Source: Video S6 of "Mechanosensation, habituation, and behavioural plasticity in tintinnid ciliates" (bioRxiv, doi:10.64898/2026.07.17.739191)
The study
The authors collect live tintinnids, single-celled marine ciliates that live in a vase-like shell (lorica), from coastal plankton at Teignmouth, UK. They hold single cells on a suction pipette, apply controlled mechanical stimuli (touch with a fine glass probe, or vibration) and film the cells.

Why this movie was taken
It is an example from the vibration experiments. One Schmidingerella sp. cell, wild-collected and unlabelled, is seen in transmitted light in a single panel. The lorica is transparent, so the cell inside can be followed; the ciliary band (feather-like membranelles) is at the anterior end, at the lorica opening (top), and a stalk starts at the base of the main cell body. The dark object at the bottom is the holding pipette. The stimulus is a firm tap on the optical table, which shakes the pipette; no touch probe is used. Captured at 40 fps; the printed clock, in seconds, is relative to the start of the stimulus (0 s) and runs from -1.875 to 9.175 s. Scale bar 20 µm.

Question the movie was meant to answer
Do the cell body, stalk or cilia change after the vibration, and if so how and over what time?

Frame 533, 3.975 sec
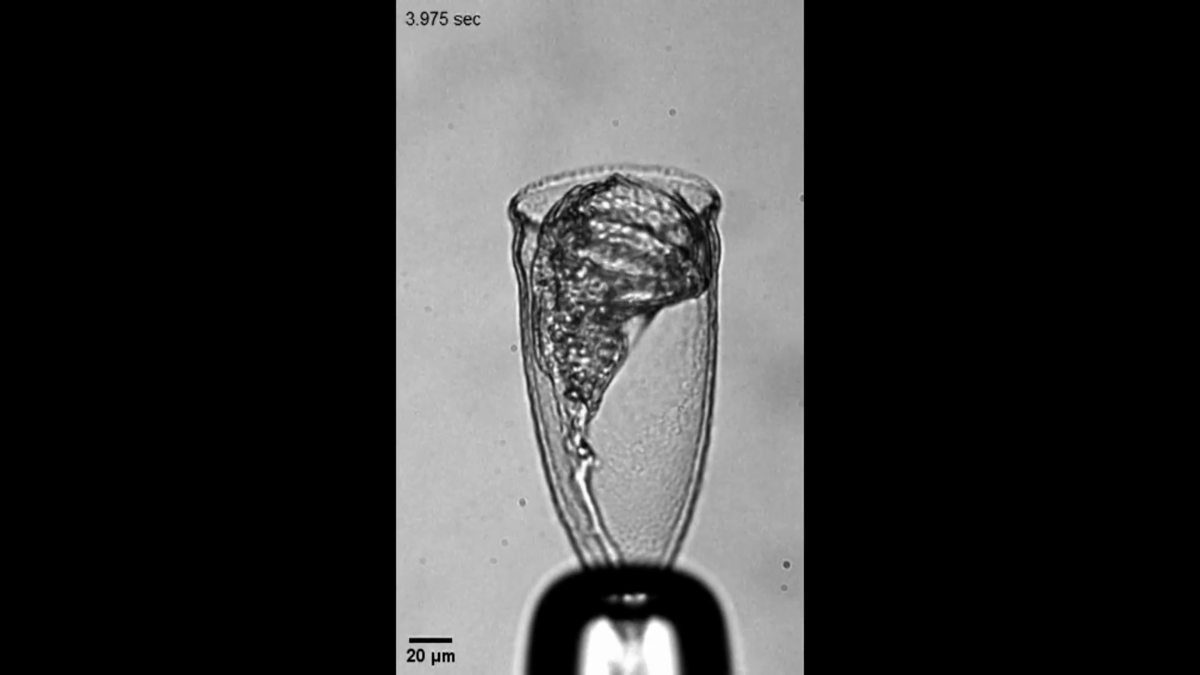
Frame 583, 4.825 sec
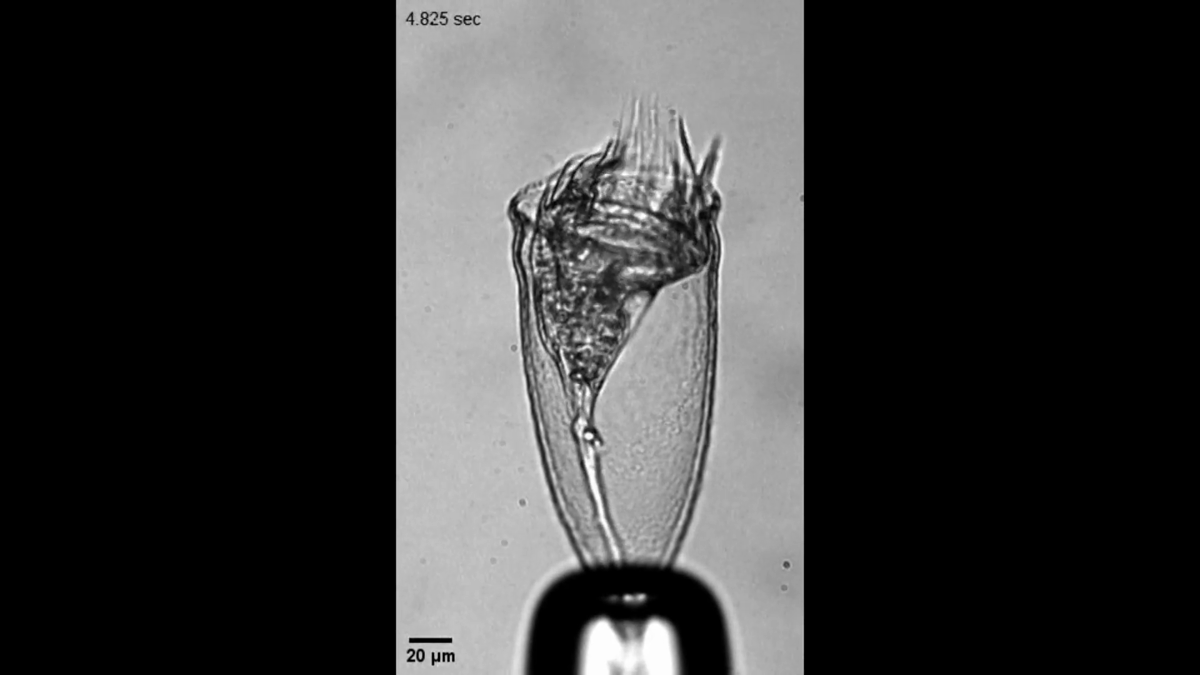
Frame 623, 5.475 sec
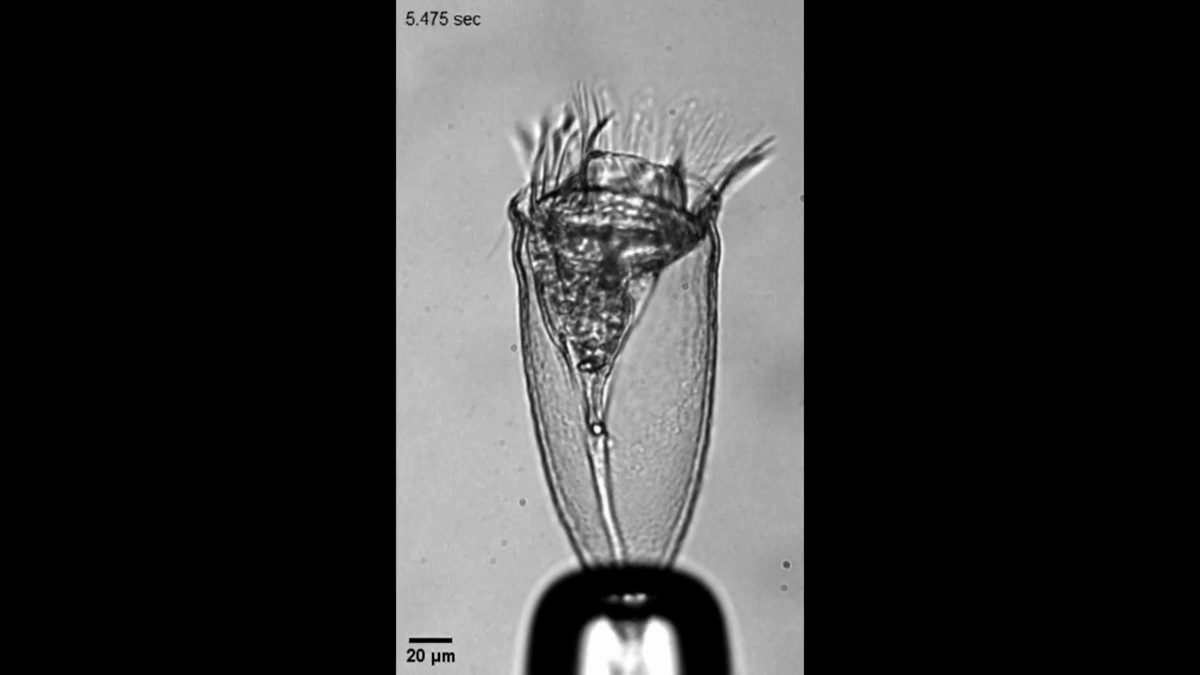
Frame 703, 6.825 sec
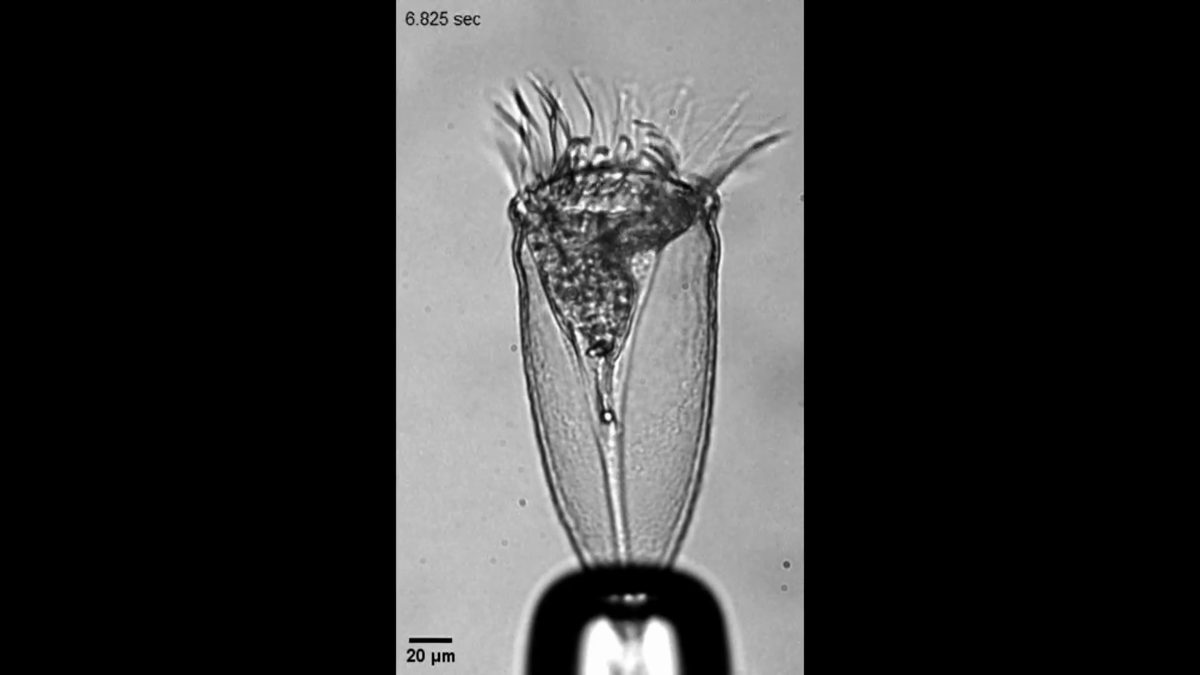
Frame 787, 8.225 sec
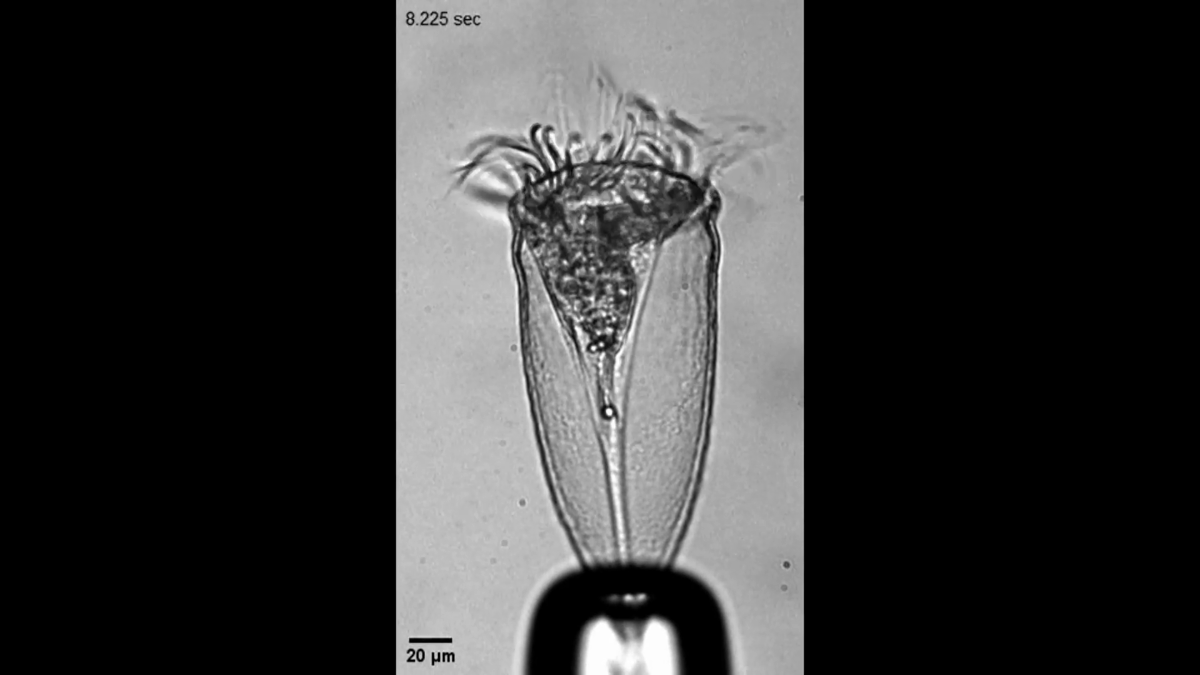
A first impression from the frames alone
The crown passes through an open, erect but apparently non-beating state for more than a second. Seen: from about 5.05 to 6.8 s the outer plates stand raised and spread with sharp outlines and near-constant positions. The obvious smear and whole-crown posture cycling of the beating crown come only after about 7.0-7.5 s. Inference: membranelle posture (folded versus erect) and beating may be controlled separately, so unfolding would be a relaxation or posture change rather than the first stroke. A beat locked near 40 Hz could look frozen, but it should smear the fastest plates, as it does in the apparently frozen baseline frames.

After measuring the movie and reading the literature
Reopened ciliary crown stands still before beating
After a shock, one shelled single-celled swimmer spread the feathery cilia at its mouth and held the outer ones upright and nearly still for about a second before they beat again.

What could not be tested comes first: there is no high-speed film of this cell and no tracer flow during the hold, so 'not beating' means 'no beat visible at 40 frames per second'. Everything about Schmidingerella rests on one event in one cell.

When the table is tapped, the cell stops its crown, folds it and retracts. On re-emergence, outer plates appear in kymographs as smooth diverging tracks from about 4.2-4.7 s, breaking into beat-like scatter at about 6.5-6.8 s. Left plates stay correlated for 1.27 s, against at most 0.27 s in baseline and none after recovery. The best 1.17-s window gives a median correlation of 0.93 in the hold, 0.77 in baseline and 0.15 late. Change grows with elapsed time, as slow drift predicts.

The first reader's details need correction. Until about 5.5 s the plates are still opening. Beating returns between about 6.3 and 6.9 s, earlier than stated. Sharp outlines prove nothing, since beating plates are equally sharp. The inner or near-side bars already move from about 5.6 s.

A beat locked to the camera is the serious alternative. Baseline freezes briefly, but neighbouring plates then show different stroke phases, whereas outer plates in the hold are all extended. Small twitching remains possible: residual motion is above that of the folded crown.

The state repeats in the one other contraction movie, a Stenosemella filmed at 203 fps, though its crown changes posture from time to time.

Opening and beating are therefore separated in time. Separate control is untested: body emergence may splay the plates, and one falling signal with two thresholds would suffice.

The source paper lists arrest, folding, re-emergence and re-beating, and says beating recovers later than re-emergence in Stenosemella. Its Fig. S7A also shows this, without comment: in three of three kymographs the crown rises smoothly from about 10 s and striping begins only at about 25-29 s. The kymograph of this cell is too coarse to tell, and Fig. S8 shows only vibration. Motionless membranelles in folded tintinnids are already recorded.

What remains is modest: a duration for the erect hold in one Schmidingerella event, and a possible regional restart, inner bars, then far and right plates, then left. The restart was seen once, is threshold-sensitive on the right and inner regions, and could not be tested cleanly in Stenosemella. Re-examining the lab's 33 recorded events would test whether it recurs; faster film would be needed for the beat itself.

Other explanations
(a) Beat locked near the 40-fps camera: about 4%. For: mean 36 Hz in this genus, and baseline briefly freezes. Against: baseline lock lasts at most 0.27 s with neighbours at different stroke phases, while in the hold outer plates are all extended; S7 was captured at 203 fps. (b) Small unresolved twitching: about 10%; not excluded. (c) Repeated frames: excluded, clock, body and inner bars move. (d) Plates splayed mechanically as the body emerges: about 45% as the cause of opening; spread coincides with body rise. In S7 the spread crown part-closes and reopens several times at about 12.7-22.5 s, which hints at active posture change, but body movement could do it. (e) One falling signal with two thresholds, for folding and beating: about 50%, untested and compatible with (d).

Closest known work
Nearest opened: PMC6736674, Antetintinnidium mucicola, collar membranelles 'motionless and bent towards the centre of the peristomial field' in contracted cells; PMC6055699 says the same for Tintinnopsis everta. Same: arrest with folding. Differs: no reopening or restart in the passages read. What is left as new is a duration for the erect hold in one Schmidingerella event, plus a possible regional restart. PMC7384128 (opened): endoral cilia beat and pump the peristomial field in Schmidingerella, a possible source of the early inner motion. PMC6189993 (opened): Vorticella stalk re-extension, no match on oral cilia. PMC12235346, PMC7737391 (opened): nothing relevant. PMC5531833 (not opened): ciliary arrests in Platynereis larvae. Echevarria et al. 2016 on Favella, cited by the source, was not found in the searchable set and is unread. Upright inactivated cilia in Paramecium: a lead from memory only.

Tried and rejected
Edge sharpness: beating plates are as sharp as still ones. Whole-crop frame difference: 4-8 in both the hold and the baseline near-lock. Per-tile onset in the main movie: early values at x 580-600 are opening motion. Right-side onset is threshold-sensitive: 6.48-6.55 s at four thresholds, 7.48 s at 0.65; inner onset runs 5.08-6.42 s. Background motion as a flow test: no response away from the crown even in baseline, so uninformative about pumping. S1 correlation: flat over lag, uninformative. S7 correlation on a mostly dark crop is insensitive. S7 sweeps of about 0.6 s at 24.7-26.5 s: not used, 15-Hz decoding may alias a 31-Hz beat. Main frames decoded at 30 of 40 per second, all multiples of 25 ms. Searches cover open PMC only.

